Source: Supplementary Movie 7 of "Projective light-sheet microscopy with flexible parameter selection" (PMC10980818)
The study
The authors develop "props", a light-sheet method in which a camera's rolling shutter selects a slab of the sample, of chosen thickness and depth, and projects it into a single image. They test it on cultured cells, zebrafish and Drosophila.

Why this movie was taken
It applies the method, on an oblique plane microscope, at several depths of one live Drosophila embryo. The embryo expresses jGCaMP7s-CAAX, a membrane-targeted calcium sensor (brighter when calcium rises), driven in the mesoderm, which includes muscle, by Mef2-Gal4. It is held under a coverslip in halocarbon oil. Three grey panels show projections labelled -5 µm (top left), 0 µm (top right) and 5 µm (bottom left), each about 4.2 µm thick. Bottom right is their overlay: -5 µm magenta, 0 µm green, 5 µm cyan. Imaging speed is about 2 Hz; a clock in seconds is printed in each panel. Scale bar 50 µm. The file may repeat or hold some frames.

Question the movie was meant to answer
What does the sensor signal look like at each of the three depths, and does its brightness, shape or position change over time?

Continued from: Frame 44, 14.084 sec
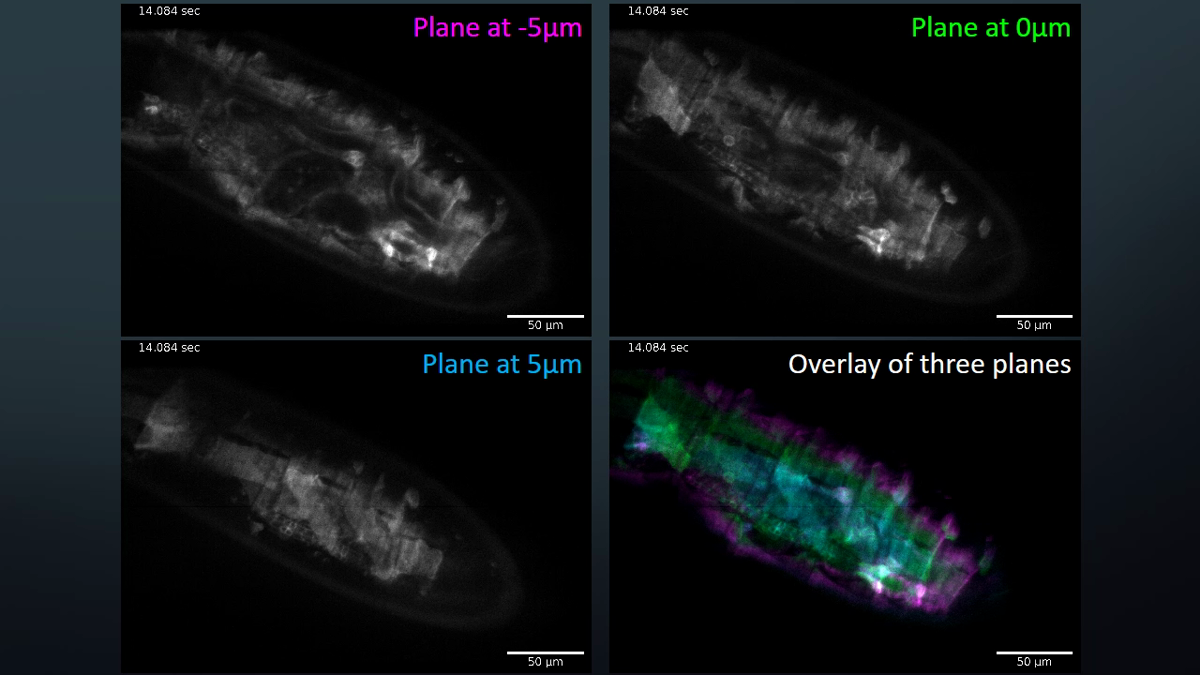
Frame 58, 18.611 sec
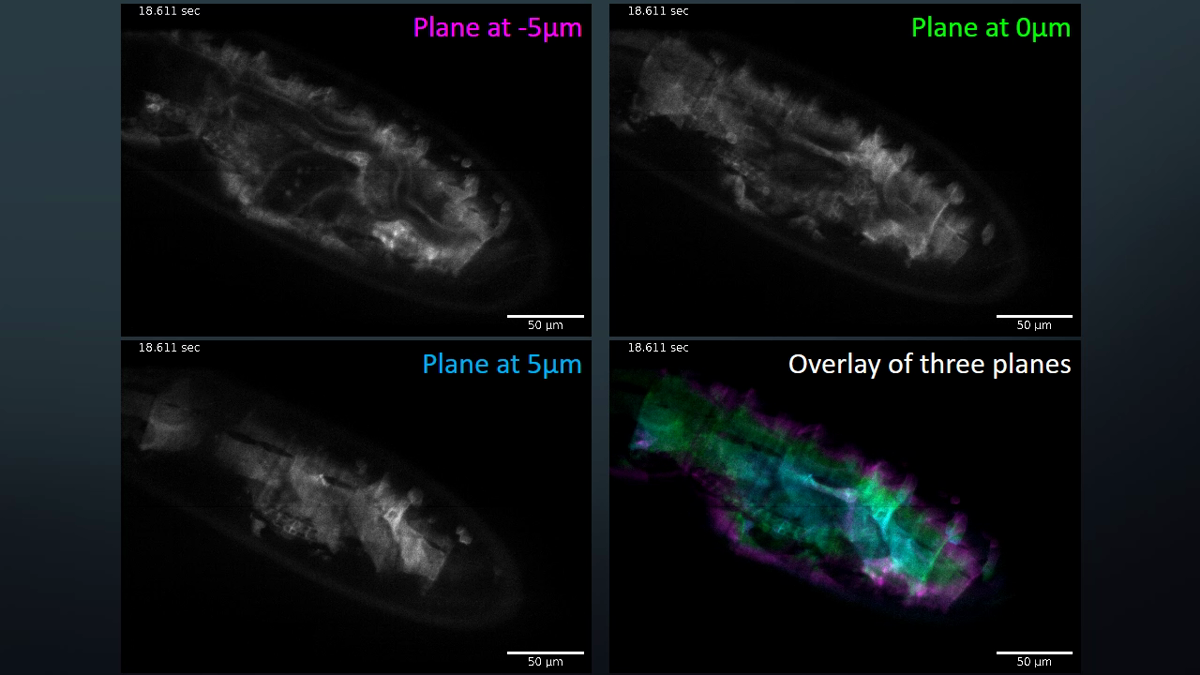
A new muscle group near the body-wall end now contracts, on the side opposite the rim cluster. By 14.6 s its calcium signal is rising at 0 µm, and by 15.6 s the block is bright at 0 and -5 µm and drawn into a narrow, compact shape. It holds this through 17.1 s, then dims and widens by 18.1 s. Brightening with narrowing, then the reverse, fits calcium-driven shortening and relaxation better than tissue drifting through a slab.

By 18.6 s the block brightens again, less compactly, and the neighbouring block toward that end also brightens at 5 µm. Shared motor drive could recruit both, but one such frame does not establish a travelling wave.

The rim cluster fades from 0 µm after 15.6 s and dims at -5 µm while the new group stays active, so the two sides are not locked together. Beyond the gap, the relaxed muscle stays dim. A strand beside the first block lengthens at 0 µm, perhaps a stretched fibre or fold.

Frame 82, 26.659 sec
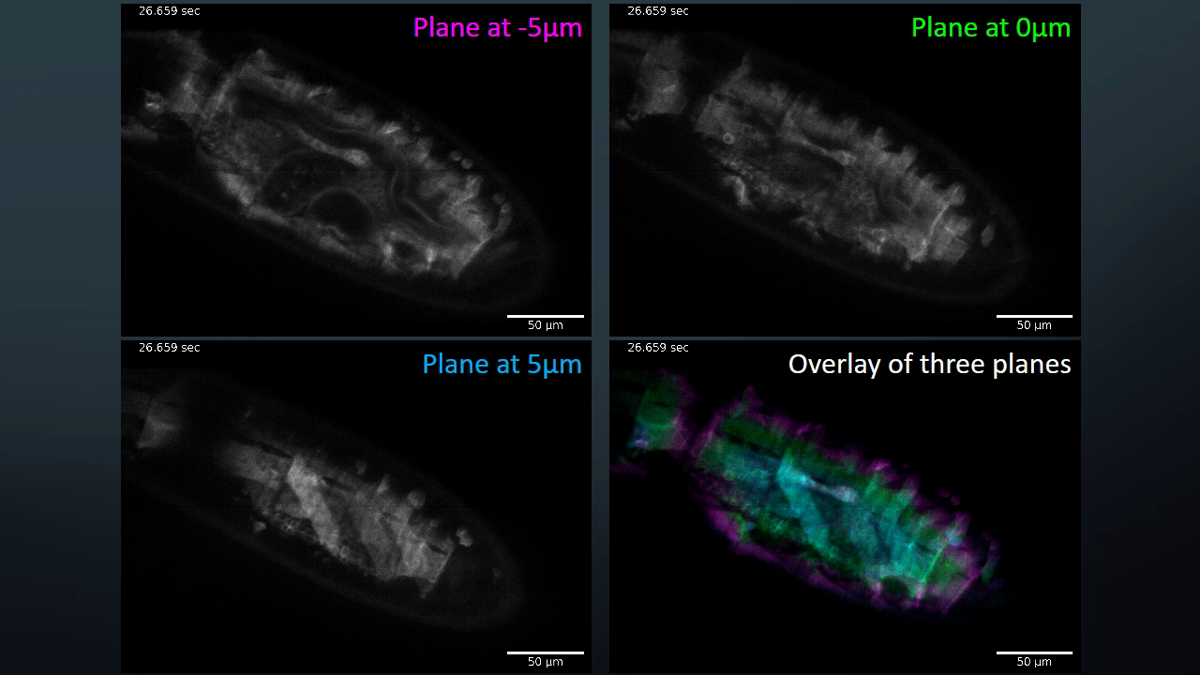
Calcium activity now involves both sides of the body wall, then the first block, before most of the trunk quiets. By 19.1–19.6 s the block near the body-wall end forms a bright, narrow band across the trunk at 0 µm, while rim muscles on both sides are bright at -5 µm and a lengthwise rim strip lights up at 0 µm. The two sides can therefore be co-active, probably through shared motor drive, so their separation holds only at times.

By 21.1 s the lengthwise fibres of the first block flare at 5 µm across its full width, as the band starts to fade. The order runs toward the gap, but the muscle between stays dimmer, so a continuous wave is not shown. Both signals drop by 22.6 s and the band widens, as expected when calcium is cleared and fibres re-extend.

From 23.1 s the wall at the gap begins to sink, partly recovers at 24.1–24.6 s, and opens fully into -5 µm by 25.2 s while the wedge stays dim. Sustained wedge activity is therefore unnecessary for sinking; pull from unseen muscle or a fluid shift is possible. Unlike the crease of 9–12.6 s, this one stays at the gap. By 25.7 s the first block's oblique band brightens sharply, without shortening and without the lengthwise fibres beside it, and it is weaker by 26.7 s.

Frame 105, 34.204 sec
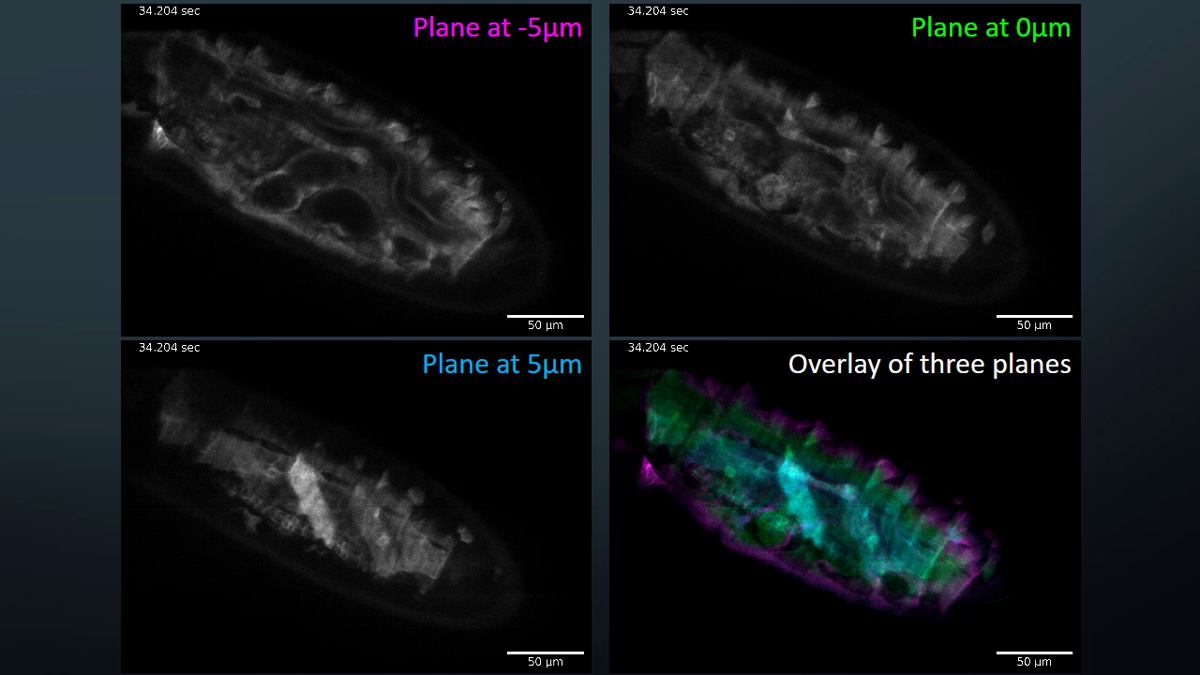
The wall recovers, a gut chamber begins to constrict, and then the oblique band fires. By 29.2 s the gap closes quickly and gap-side fibres return to 5 µm while the wedge stays dim, so elastic recoil or fluid pressure is enough to explain the rise. The first block's oblique band dims by 30.2 s and brightens briefly at 30.7–31.2 s.

From about 31 s a chamber at -5 µm slowly shrinks. Its outline brightens, and by 34.2 s it is narrow and waisted, while a round, cell-filled lobe rises into 0 µm by 33.2–33.7 s. The muscle above has not yet shortened, so contraction of the visceral muscle itself is more likely than a squeeze from the body wall. Calcium pulses in visceral muscle are known to drive constrictions of the younger embryonic midgut (PMC9275821), but crowded membrane could also brighten the outline here.

Beyond the gap, a small rim patch flares at -5 µm by 32.2 s and the tissue end there draws slightly toward the trunk, which suggests local contraction. At 34.2 s the oblique band brightens strongly at 5 µm while the fibres beside it stay dim. Its width is unchanged and it is only slightly shorter, so this is activation with little contraction yet, in a different fibre set from the lengthwise block that twitched at the start.

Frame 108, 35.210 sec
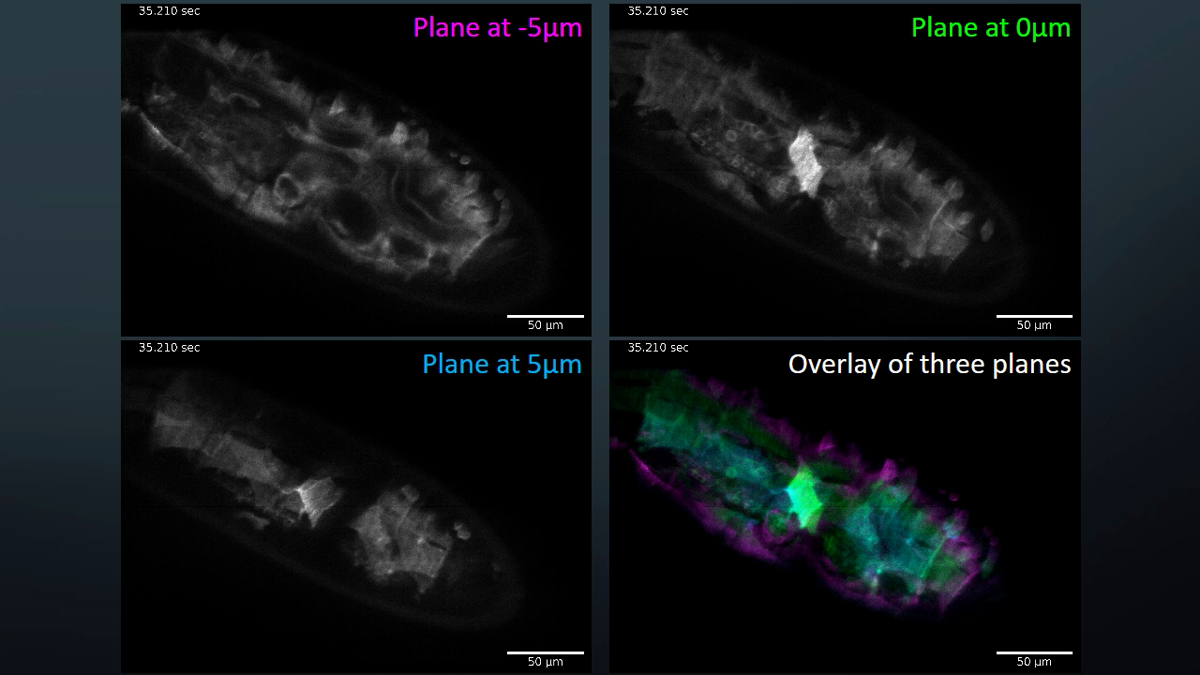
The oblique band contracts strongly, pinching the trunk and pulling the body wall inward. By 34.7 s it has shortened from about 62 to 44 µm along its long axis, running obliquely across the trunk, while staying at 5 µm. By 35.2 s a compact, very bright block about 40 µm long appears at 0 µm, only a small wedge remains at 5 µm, and a gap separates the muscle sheets on either side. Shortening before sinking suggests that myosin-driven tension in these fibres buckles the wall inward, although deeper muscle could help. Calcium probably remains high; packing sensor-bearing membrane into less area also adds brightness. The neighbours stay dim, so the pinch is not a visible wave.

The shrinking gut chamber had already pinched into two lobes at 34.7 s, before the wall sank, and is reduced to a small ring by 35.2 s as the nearby rim is drawn in. Visceral constriction therefore probably started this collapse and the body-wall squeeze completed it. The cell-filled lobe is displaced at the same time. Beyond the gap, the bright rim patch fades into a thin strip as that end moves outward, which fits its relaxation or passive re-extension.

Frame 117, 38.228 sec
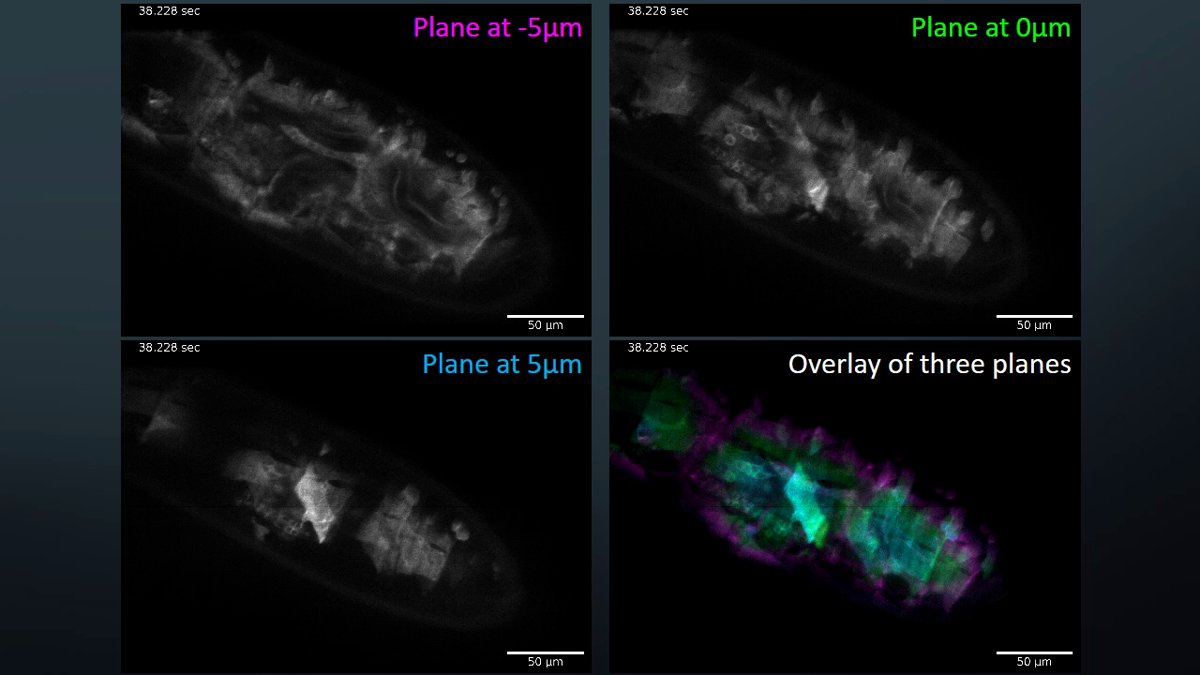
The oblique band holds its squeeze for about 2 s, then lets go quickly. Its signal reaches -5 µm at 35.7–36.2 s, so the contracted fibres span all three slabs at the deepest point of the pinch. At 0 µm they stay compact, about 33 µm long, until 37.2 s, with the -5 µm patch already weakening and the 5 µm wedge brightening. By 37.7 s they lengthen, and by 38.2 s they form a long crosswise band at 5 µm with only a bright remnant at 0 µm. Cross-bridges are probably releasing as SERCA clears calcium. The band stays bright, which fits slow sensor decay or residual calcium.

At -5 µm the small ring is replaced by a broader chamber and a long tubular outline, as expected if gut refills the released space.

As the pinch releases, gap-side muscle fades from 5 µm by 37.7 s, and a reopened fold crosses -5 µm by 38.2 s. Internal fluid moving back into the pinched region could draw that wall down, though unseen muscle may pull it. Neighbours remain dim, so the contraction has not visibly propagated.

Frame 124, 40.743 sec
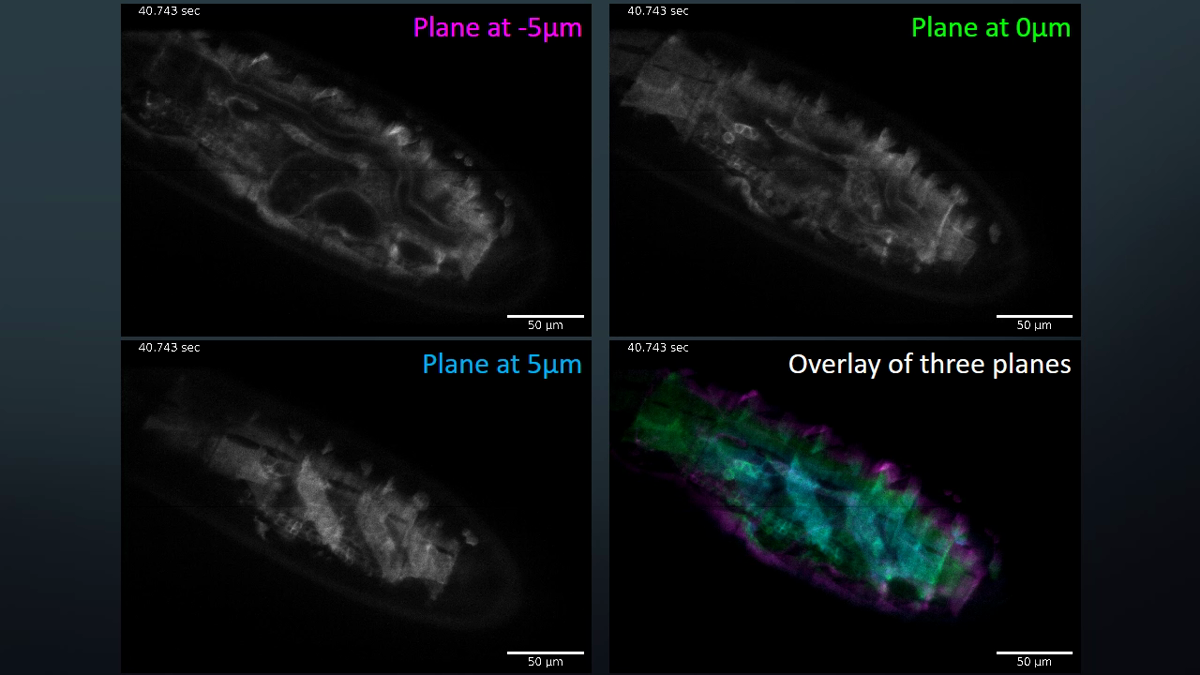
The oblique band finishes relaxing and the trunk springs back to a long, smooth shape. Release first pauses: at 38.7 s more of the bright band dips into 0 µm, perhaps from residual tension. By 39.7 s the band is back at 5 µm and nearly at full length, its 0 µm signal has largely faded, and both the gap-side fold and the space between the band and the next muscle sheet have closed. The stretched wall and internal fluid pressure probably drive this recoil, since the muscle beyond the gap stays dim. The far end of the trunk is pushed outward by about 5 µm between 38.7 and 40.7 s, as expected if displaced fluid returns.

The band is still bright once extended, then dims at 5 µm over the next second until it only slightly exceeds its neighbours. As after the first block's twitch, sensor signal outlasts shortening, fitting calcium clearance plus slow sensor decay.

Inside, two large round chambers open at -5 µm by 40.7 s, probably gut regaining space as the squeeze ends. Small rim patches on one side brighten there by 40.7 s, possibly new local activation or tissue entering the slab; no wave is visible.

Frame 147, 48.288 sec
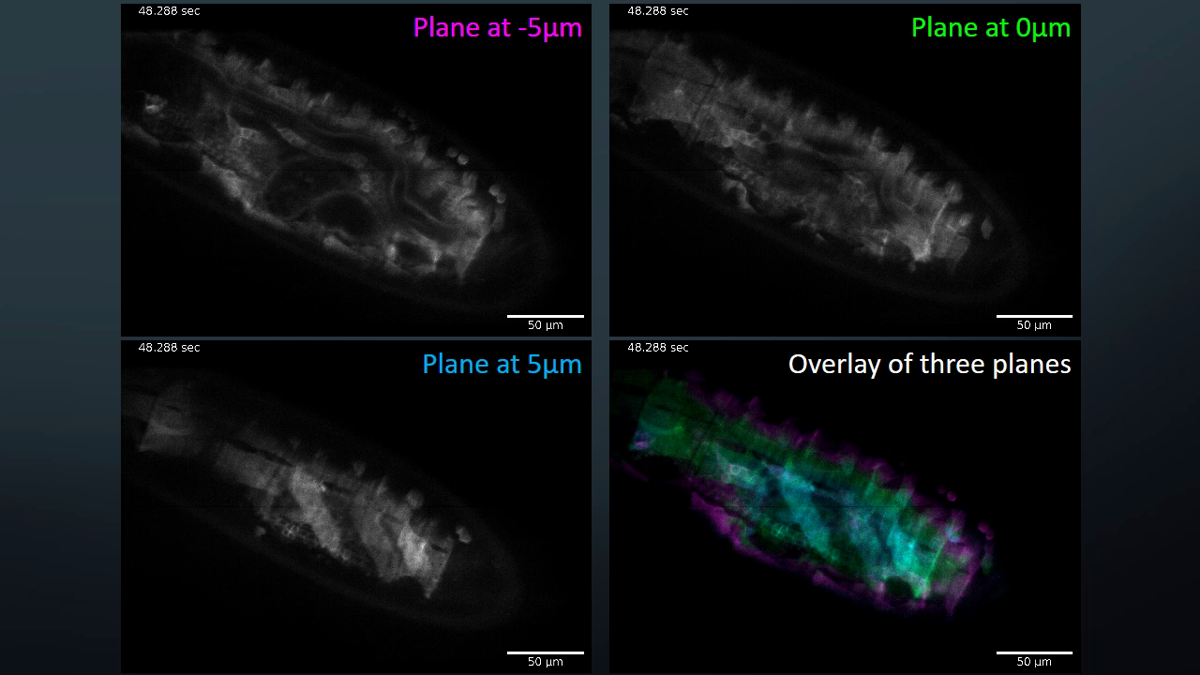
The trunk stretches out and draws back, one rim muscle twitches, and calcium then rises again near the body-wall end. By 41.7 s the far end has moved out a few micrometres more and it returns by about 8 µm by 47.3 s, with muscle beyond the gap rising into 5 µm at 42.8 s, while most muscle stays dim. Internal pressure left by the released pinch could extend the wall this way, though unseen muscle may act too.

A rim patch near the gap, on the side opposite the scalloped edge, flares at -5 µm by 44.3 s. By 44.8 s it has shortened from about 37 to 22 µm, and it stays a bright knot until 46.3 s before dimming and extending back along the rim by 48.3 s. Brightening, compaction and re-extension fit a contraction cycle, and the two large chambers barely change, so this small group does not visibly squeeze the viscera.

Gap-side muscle fades from 5 µm over the same seconds and partly returns by 48.3 s, probably as the wall is pulled down nearby. The first block's oblique band regains brightness at 5 µm from 45.8 s with little shortening, and by 48.3 s a patch in the block near the body-wall end is bright at 5 and 0 µm. The muscle between stays dimmer, so shared drive is possible but a wave is not shown.

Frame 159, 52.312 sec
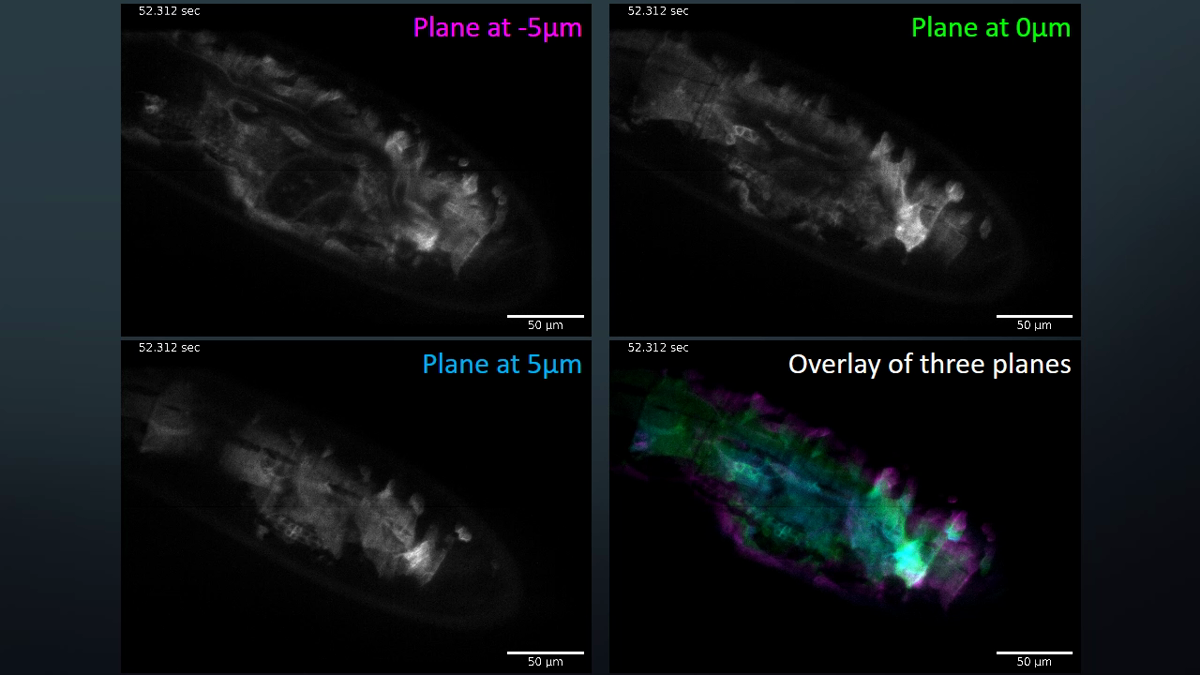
The block near the body-wall end now contracts strongly, and activity recruits muscle along the scalloped rim. Its calcium signal climbs at 5 and 0 µm by 49.8 s as the block draws into a compact knot. By 50.8 s the 0 µm knot is very bright while the 5 µm part shrinks to a wedge, so shortening fibres are probably buckling the wall inward, as in the oblique band's pinch.

On the scalloped side, a rim muscle at that end flares by 50.3 s at 0 and -5 µm. By 51.3–52.3 s a bright band reaches from the knot across to the rim, where the group one or more segments closer to the gap, the one active at 15–20 s, brightens as the end muscle dims. This order is a hint of activation passing toward the gap, opposite to the indentation of 9–12.6 s, probably through sequential motor drive, but tissue drawn into the slabs could mimic it. The oblique band loses its signal early and does not join.

At -5 µm, one of the two large chambers, the one nearer the contraction, shrinks from about 50.3 s and has almost disappeared by 52.3 s, as expected if the viscera are squeezed or pushed out of the slab.

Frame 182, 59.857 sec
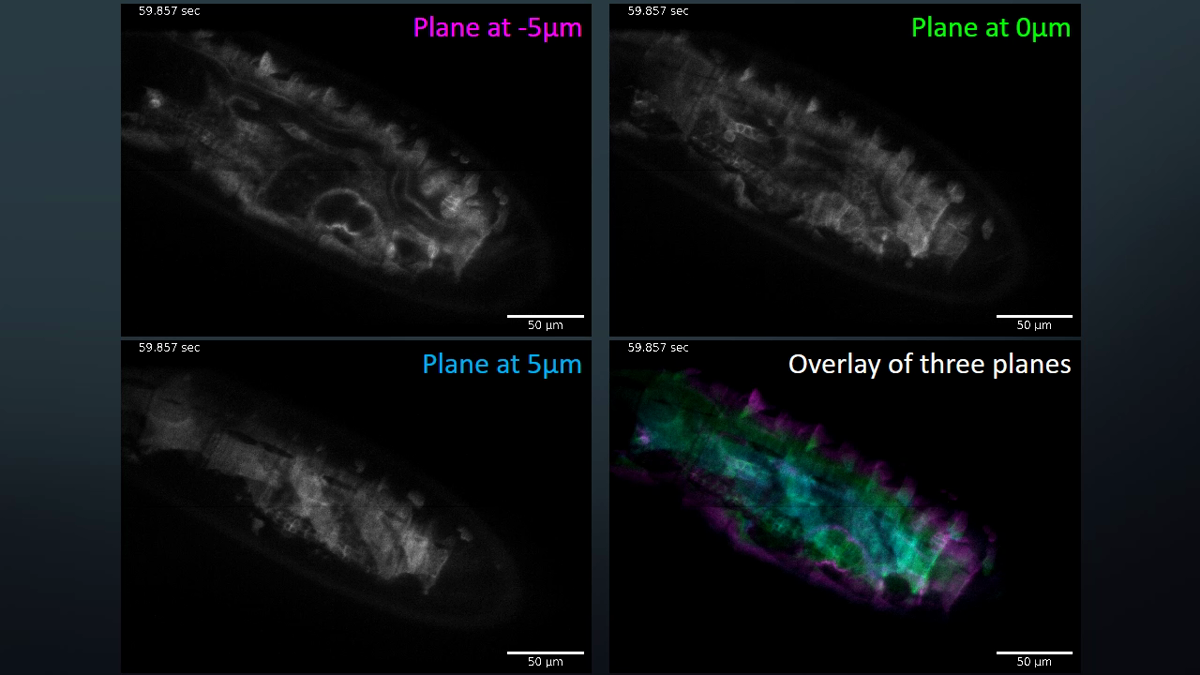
A gut chamber refills and then constricts, apparently on its own, while the body-wall knot relaxes slowly. The chamber reappears at -5 µm by 53.8–54.3 s, when the knot at 0 µm is still bright and compact, so its return does not wait for the body wall to let go. The knot dims by 54.8 s and fades into a broad sheet that also spreads at 5 µm. Calcium clearance and cross-bridge release probably let the stretched wall re-extend these fibres.

From 55.8 s the gap-side part of the chamber's outline brightens. The bright zone spreads along the wall, an indentation appears in it by 57.3–57.8 s, and by 59.9 s the chamber is two-lobed; a bright patch moves the same way through the overlying gut at 0 µm. The wall above is relaxing, so this fits a calcium-driven wave of visceral muscle contraction moving away from the gap. Crowded membrane in the indentation probably adds brightness.

The rim patches that followed the end muscle dim, while one near the gap flares by 55.3 s, with no clear front between them. A fold deepens at the gap by 58.3 s and closes by 59.9 s without travelling, when the first block brightens again at 5 µm without clear shortening.

